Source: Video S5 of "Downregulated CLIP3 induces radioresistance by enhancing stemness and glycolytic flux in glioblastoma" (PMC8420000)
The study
The authors expose human glioblastoma cell lines and patient-derived glioblastoma stem-like cells to X-rays and study the proteins Spy1 and CLIP3, stem-cell properties and glucose metabolism, including the glucose transporters GLUT1 and GLUT3.

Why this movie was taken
It belongs to a set of live-cell movies of GLUT3 in two glioblastoma lines, U87MG and T98G, each filmed as control, after irradiation, or after CLIP3 siRNA. This one shows irradiated T98G cells (6 Gy according to the matching figure legend), stably expressing GLUT3 tagged with GFP. The only signal is GLUT3-GFP, shown in grey: brighter means more tagged transporter. Cells were grown on glass-bottom dishes and imaged live at 37 °C on a Zeiss LSM 800 confocal microscope. Single panel, 99 frames. The frames shown carry no clock or scale bar, and the frame interval and time since irradiation are not stated for this file.

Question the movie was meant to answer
Where is GLUT3-GFP in irradiated T98G cells, and how, if at all, does its distribution change over time?

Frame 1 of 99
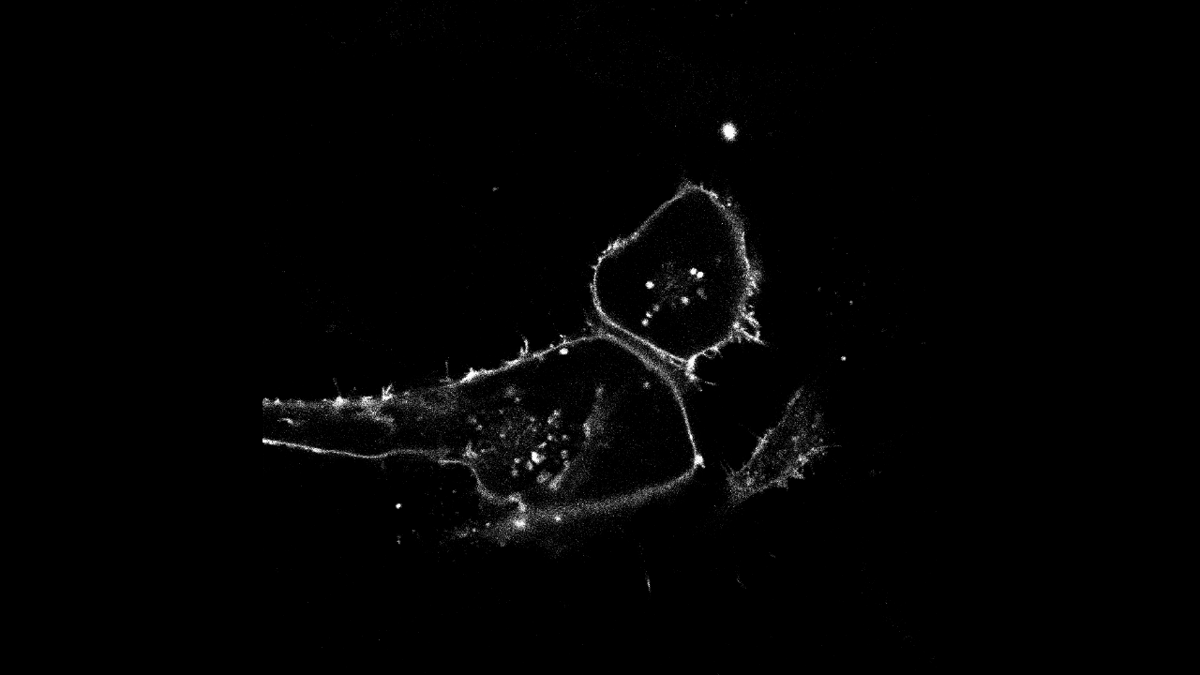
T98G glioblastoma cells take up glucose through transporters such as GLUT3, a high-affinity membrane protein that lets glucose flow down its gradient. Only transporter at the cell surface can import glucose. The surface pool depends on delivery of new protein, endocytosis, recycling and degradation, so a shift in any of these could change uptake. In adipocytes, CLIP3 (CLIPR-59) helps control GLUT4 trafficking, which makes it a plausible regulator here. The movie asks where GLUT3-GFP sits after irradiation and whether it moves.

At the start, the two main cells hold much of their GLUT3 at the plasma membrane: a nearly continuous rim outlines each cell, extends into fine filopodia or retraction fibres, and runs along both sides of their contact. A second pool sits inside, as discrete puncta. The elongated cell has a crowded cluster beside a large dark area that is probably its nucleus, and the rounder cell has fewer, well-separated spots. These are probably endosomes, lysosomes or Golgi-derived carriers, but without a compartment marker their identity and direction of travel are unknown. The dim neighbour is probably a thin cell edge caught in this optical section. One frame cannot show whether irradiation produced this distribution.

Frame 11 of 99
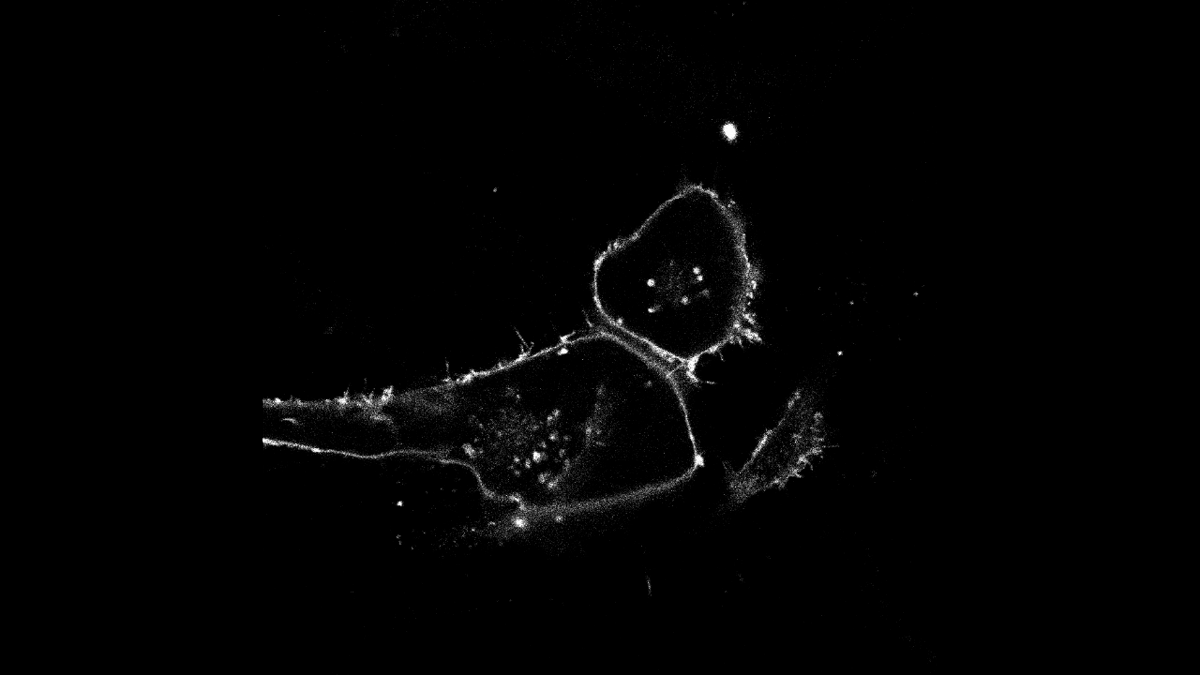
Both cells keep the same broad division of GLUT3 between rim and internal puncta, but one carrier in the rounder cell makes a clear trip to the surface. The outermost of the small puncta strung between the cell centre and the contact holds still to frame 4, leaves the chain at frame 5, covers about two and a half of its own widths, and reaches the inner face of the contact membrane by about frame 9. It is visible in every frame, so this is one vesicle travelling, not another entering focus. The direct outward run, followed by arrest, fits motor-driven transport, probably on microtubules, and then docking or capture at the cortex. The spot stays discrete through frame 11, so fusion and delivery of transporter to the surface are not shown.

The larger puncta there, and the elongated cell's cluster, mostly shift locally, as tethered or slow-moving endosomes or lysosomes would. Meanwhile a thin GLUT3-bearing process, probably a filopodium, comes to span the gap near one end of the contact, and filopodia elsewhere lengthen and rearrange, probably through actin turnover.

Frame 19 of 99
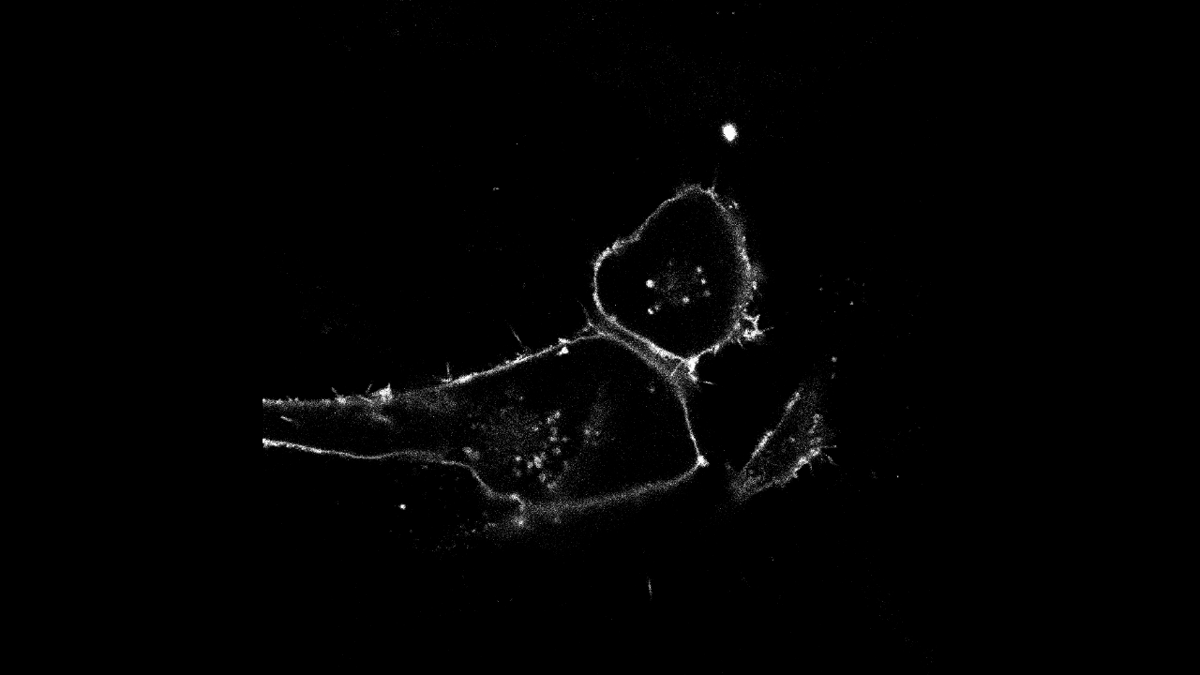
GLUT3 stays divided between the plasma membrane and internal compartments, with neither cell showing net movement from one pool to the other. In the rounder cell, the carrier that reached the contact creeps a little further and settles into the rim by about frame 15. It looks dimmer against the bright membrane but remains a compact bump in each frame through frame 19. That is how a docked or tethered vesicle should look; full fusion would have emptied its GLUT3 into the surrounding membrane, and no local burst or spread is seen.

In the elongated cell, several clustered compartments look like tiny rings, suggesting GLUT3 sits in the limiting membrane of enlarged endosomes or lysosomes. They jostle but stay together, and the rounder cell's paired puncta separate slightly, so most motion remains local.

The surface is livelier. The rounder cell's spikes near the contact fold into a looped tuft, probably through actin remodelling, while the thin bridge across the gap persists. Around it the elongated cell's rim broadens into a hazy band, perhaps a membrane sheet tilting through the optical section rather than added transporter.

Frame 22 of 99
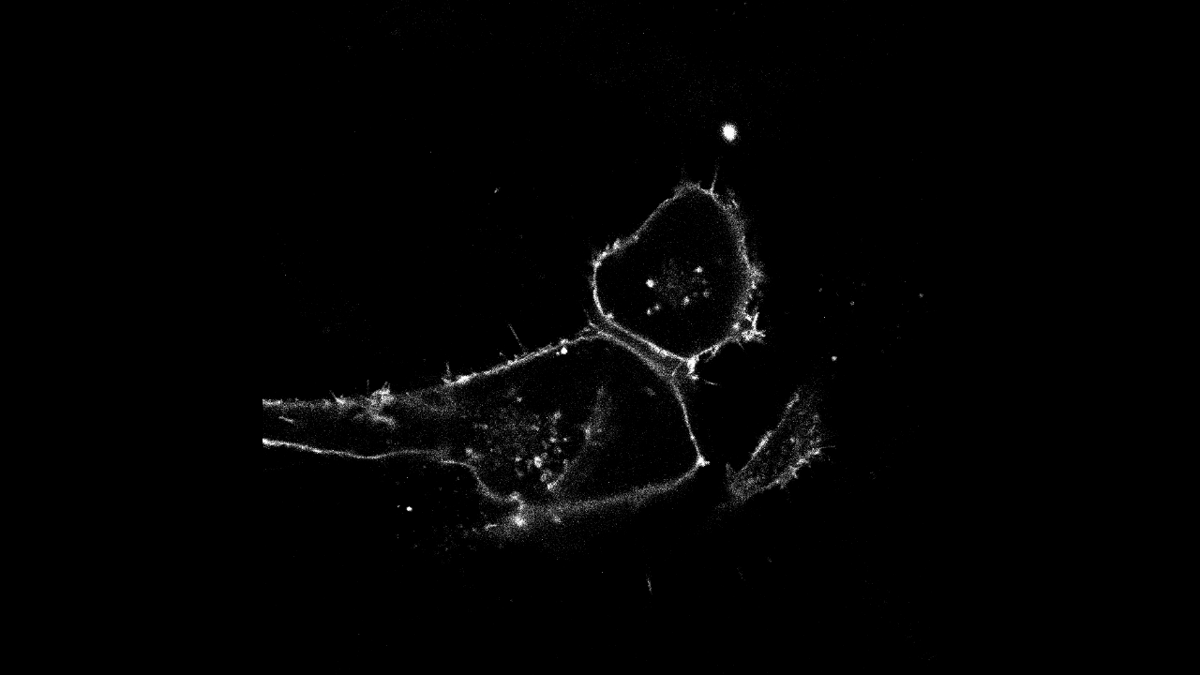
GLUT3 keeps its split between surface and internal compartments, and the clearest new feature lies inside the elongated cell. The hazy streak between its vesicle cluster and the large dark area sharpens into a curved band, which by frame 22 reaches the cluster's lower end. This could be GLUT3 in membrane lining an indented nucleus, such as ER or nuclear envelope carrying newly made protein, or a fold of the cell surface entering the optical section. The signal cannot separate these, and the band looks too diffuse to be a track of moving carriers.

The clustered compartments again only jostle. In the rounder cell, the paired puncta keep their spacing, but one of them dims sharply by frame 22 without moving or reappearing nearer the rim, so it most likely left focus. The carrier held at the contact stays a compact bump in the membrane, still with no sign of fusion.

The elongated cell's surface keeps remodelling: a membrane tuft on its narrow arm spreads into a ruffle-like patch, and signal strengthens at the kink in its opposite edge, probably as membrane folds there. Neither shows net delivery of transporter.

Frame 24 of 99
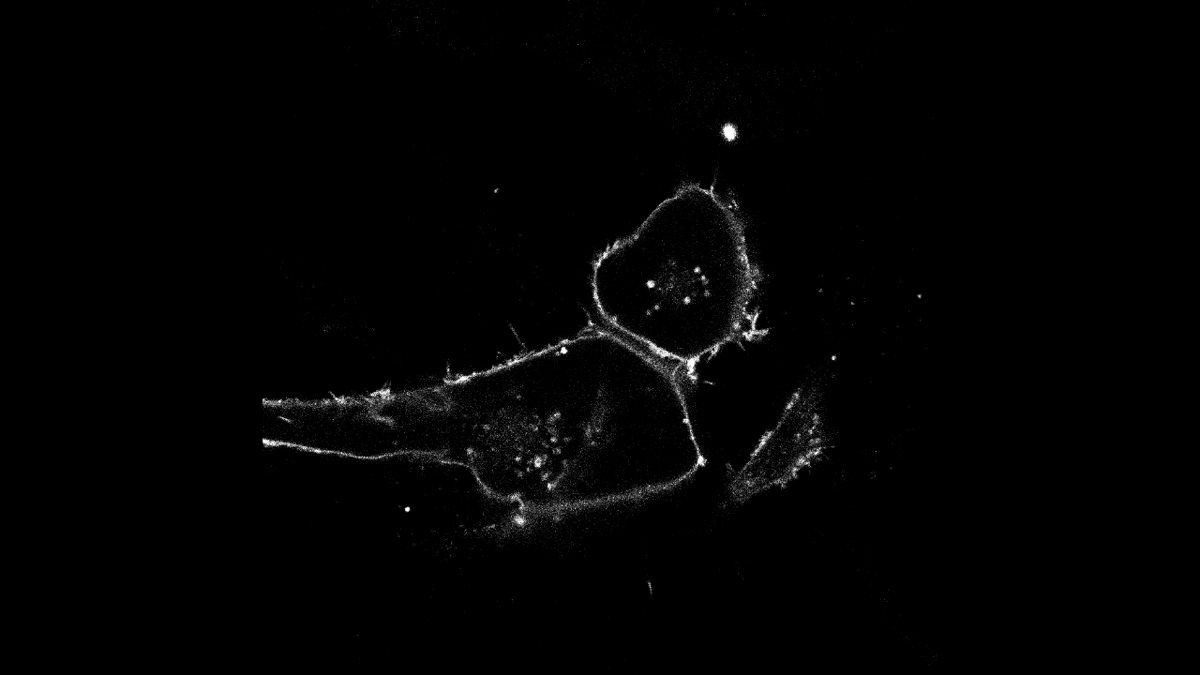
GLUT3 remains divided between the plasma membrane and internal compartments. In the elongated cell, the curved band beside the vesicle cluster weakens and breaks up by frame 24. The haze along the cell's lower margin and the ruffle-like patch on its narrow arm thin over the same frames, while the sharp rim persists. A small shift in focus or cell height explains this joint fading better than loss of GLUT3, so the band's earlier sharpening probably reflected the same effect and still does not identify its membrane.

The clustered compartments hold their places. On the elongated cell's free edge near the contact, a small bead of GLUT3 appears by frame 23 and is still there at frame 24. It could be a docked vesicle, an endocytic site or a protrusion seen end-on; no carrier is seen arriving. A filopodium at the contact's outer corner lengthens, probably by actin assembly. In the rounder cell, a faint punctum brightens and edges toward its brighter neighbour, but they do not merge.

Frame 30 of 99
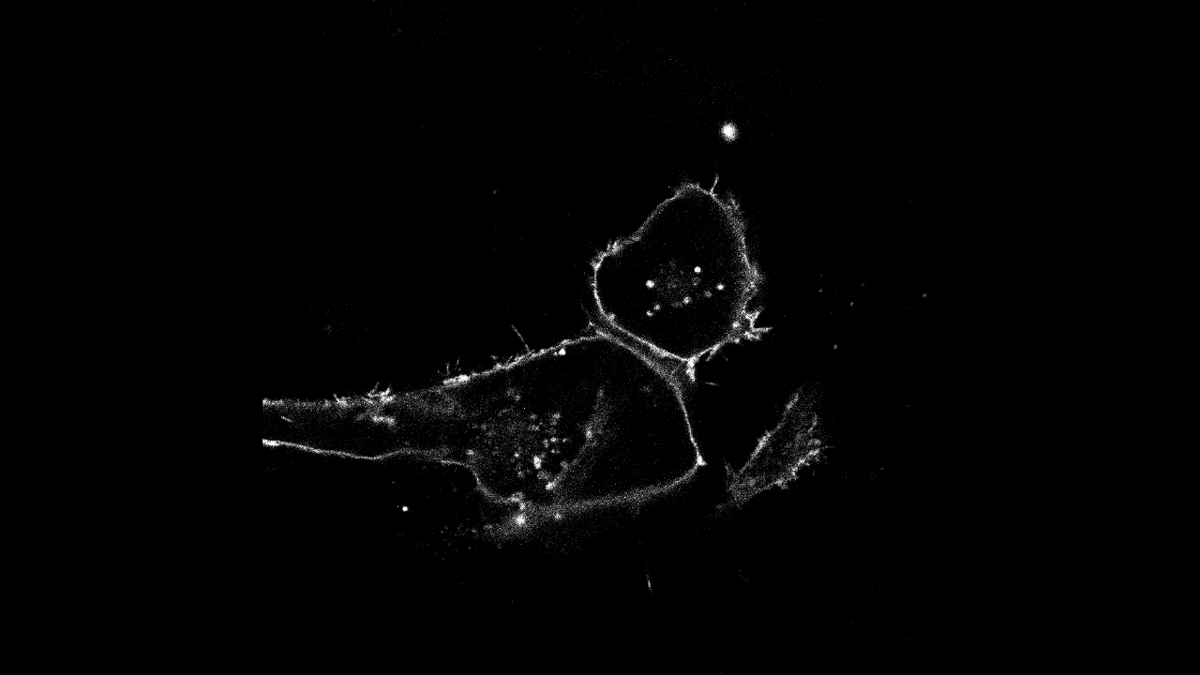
GLUT3 keeps its split between rim and internal compartments, but one carrier in the rounder cell now stands out. A dim punctum on the side of the chain facing away from the elongated cell's cluster is faintly visible at frame 28. At frame 29 a bright punctum lies less than its own width further out on the same line, and by frame 30 it has moved a similar step again. One vesicle making a short motor-driven run outward explains this best, with its brightening probably due to rising into the focal plane; arrival of a different vesicle remains possible. It is still well short of the membrane, so delivery is not shown.

In the elongated cell, the clustered compartments still only jostle. The curved band returns, reaching the cluster's lower end again by frame 30, while the lower-margin haze and narrow-arm ruffle also strengthen. This joint recovery supports a small change in focus or cell height over new GLUT3. The bead on the free edge shifts toward the contact and is lost by about frame 26, so it was short-lived; fusion, internalisation or leaving focus could explain this. Short spikes near the ruffle rearrange, probably through actin turnover.

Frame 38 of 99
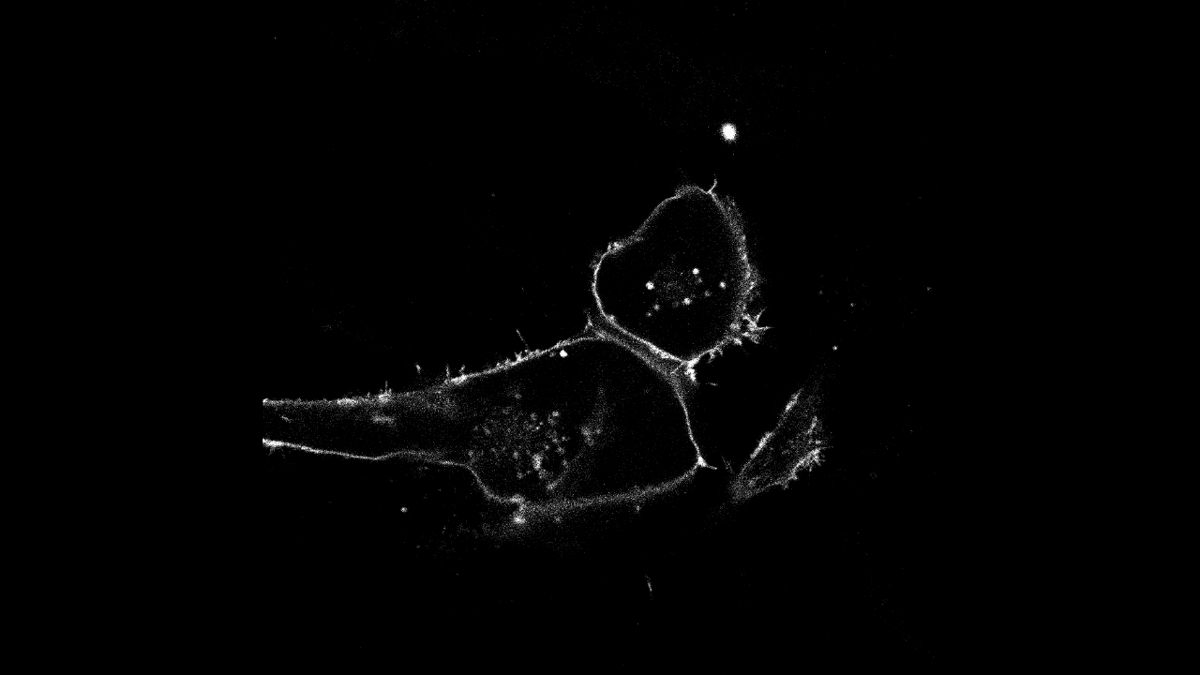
GLUT3 keeps its split between rim and internal puncta, and the run suggested for the rounder cell's bright outer punctum goes no further. It stays near its frame 30 position through frame 38, still well short of the membrane, so a stall after a short motor step or simple entry into focus fits better than sustained export. In the elongated cell, a bright punctum just under the free edge also holds its place without dispersing into the rim, as a tethered endosome or docked carrier would, so fusion is not seen.

The clustered compartments still only jostle. The curved band's lower end, the lower-margin haze and the narrow-arm ruffle weaken together again, as does a spot outside the cell, which supports a focus change over GLUT3 loss.

The elongated cell's surface is the most active part. A new filopodium beyond the ruffle is evident by frame 34 and carries a brighter tip by frame 38, while a spike grows from the cell's far corner, probably by actin assembly, carrying surface GLUT3 with the membrane.

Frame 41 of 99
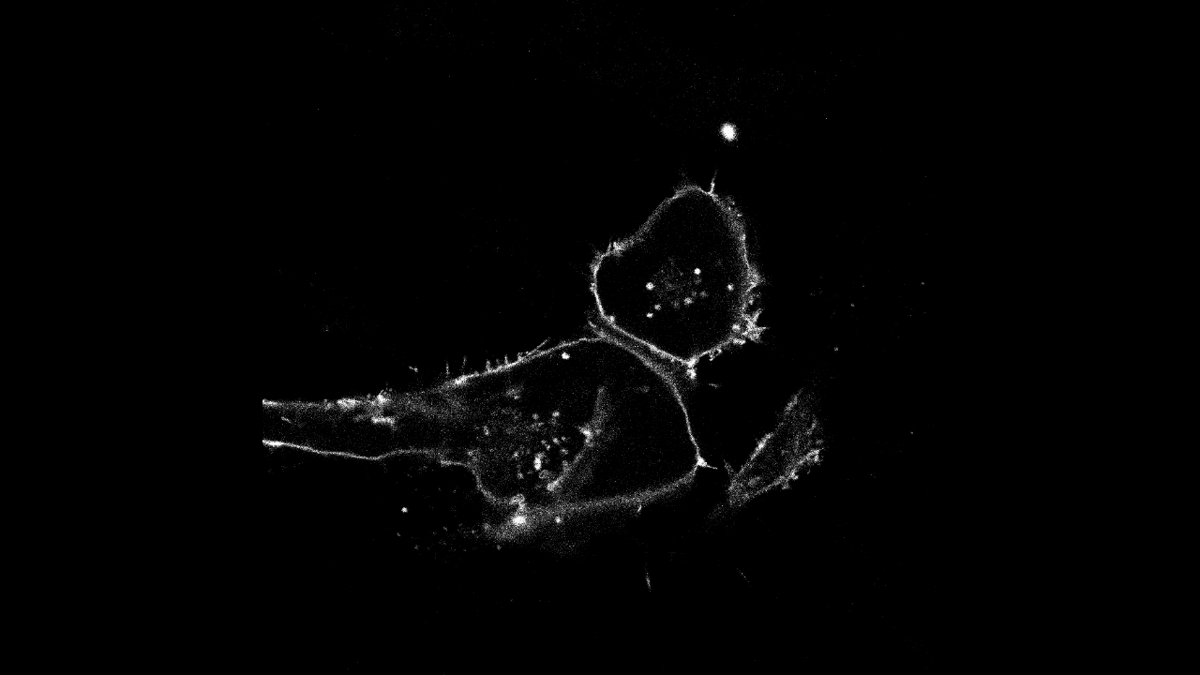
GLUT3 keeps its rim-and-puncta split, but the rounder cell's outer punctum is mobile after all. It holds still through frame 40, then steps toward the nearby free membrane by frame 41 while its neighbours barely shift, so my frame 38 reading of a stall needs softening to a pause. Pause-and-step motion suits a motor-driven endosome or carrier that detaches and re-engages, though one step is weak evidence. The spot dims as it moves, probably leaving focus, and still sits short of the rim, so delivery is not shown.

In the elongated cell, the curved band, lower-margin haze and narrow-arm ruffle sharpen together again, as does the spot outside the cell, consistent with another focus change. The clustered compartments and the punctum under the free edge stay put. The thin bridge across the contact gap becomes indistinct, through retraction or defocus. On the free edge, the long upright filopodium disappears and another lies nearly along the membrane by frame 41, suggesting rapid protrusion turnover or swinging.

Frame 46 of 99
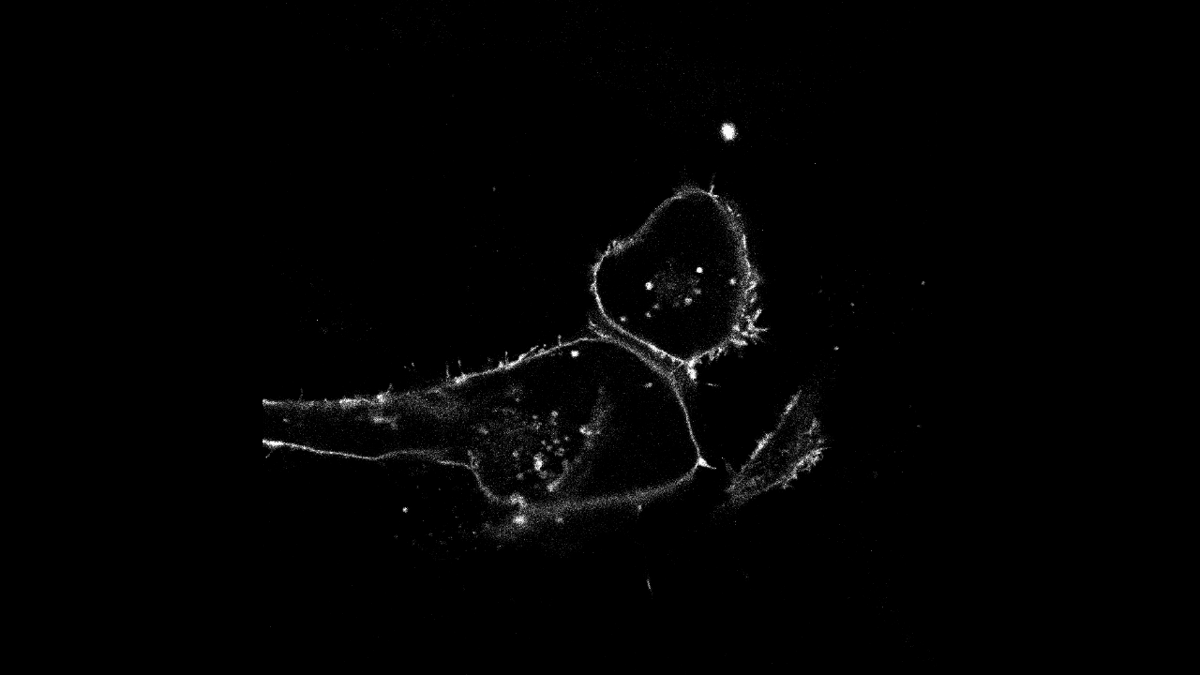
GLUT3 keeps its rim-and-puncta split, but one spot in the rounder cell now moves away from the surface. The bump held in the contact membrane since a carrier arrived there around frame 9 starts to separate at frame 42. By frame 44 it lies clear of the rim as a compact punctum of much the same brightness, and it moves further inward through frame 46. Because a bump sat at this spot from that arrival until now, the simplest reading is that the same carrier was docked for about 30 frames and then let go without fusing. A new endocytic vesicle forming at the same place is possible, but no budding step is resolved.

In the elongated cell, the punctum under the free edge, earlier stationary, slides steadily along the membrane toward the contact, probably transported along cortical actin or microtubules. Another punctum brightens between the dark area and the contact, perhaps entering focus.

The rounder cell's outer punctum completes its step to the inner margin of the free rim by frame 42 and then shifts only slightly along it. It remains visible, so my suggestion that it was leaving focus is not supported. The clustered compartments only jostle, while the long filopodium along the free edge disappears, through retraction, swinging or defocus.

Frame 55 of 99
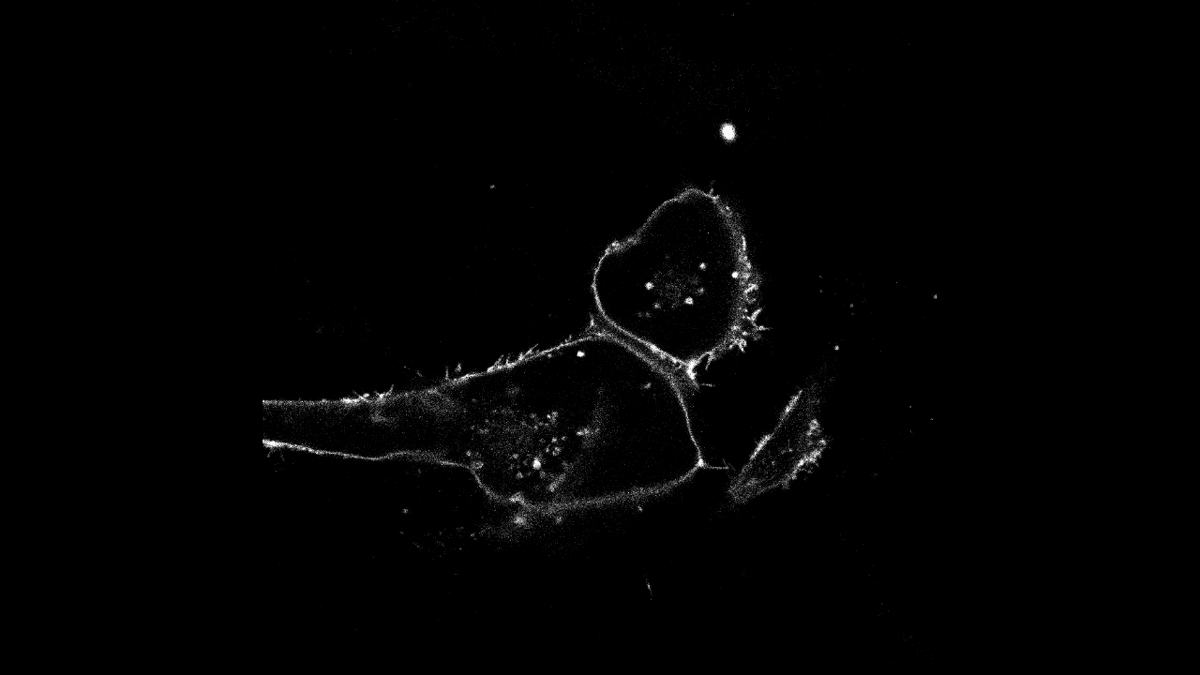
GLUT3 keeps its rim-and-puncta split, but its carriers travel both ways in the rounder cell. The punctum released from the contact membrane moves back toward the chain, reaching the chain's end by about frame 51, dimmer than before. That net inward run fits minus-end-directed transport. It also closes a round trip: the carrier went out from this chain, was held at the membrane, and came back still packed with GLUT3, which favours docking and release over fusion or fresh endocytosis. At the opposite side, the outer punctum dims in place around frames 47–49, brightens again at frame 50, and slides about its own width along the inner face of the rim by frame 53. It stays compact there through frame 55, as a carrier held at the cortex would; no spread into the membrane shows fusion.

In the elongated cell, the punctum under the free edge creeps further toward the contact while the clustered compartments jostle. The far-corner spike thins and lengthens toward the dim neighbour, probably by actin assembly, and free-edge filopodia turn over within a few frames. The contact bridge is visible again around frames 47–51, so its earlier loss was more likely defocus than retraction.

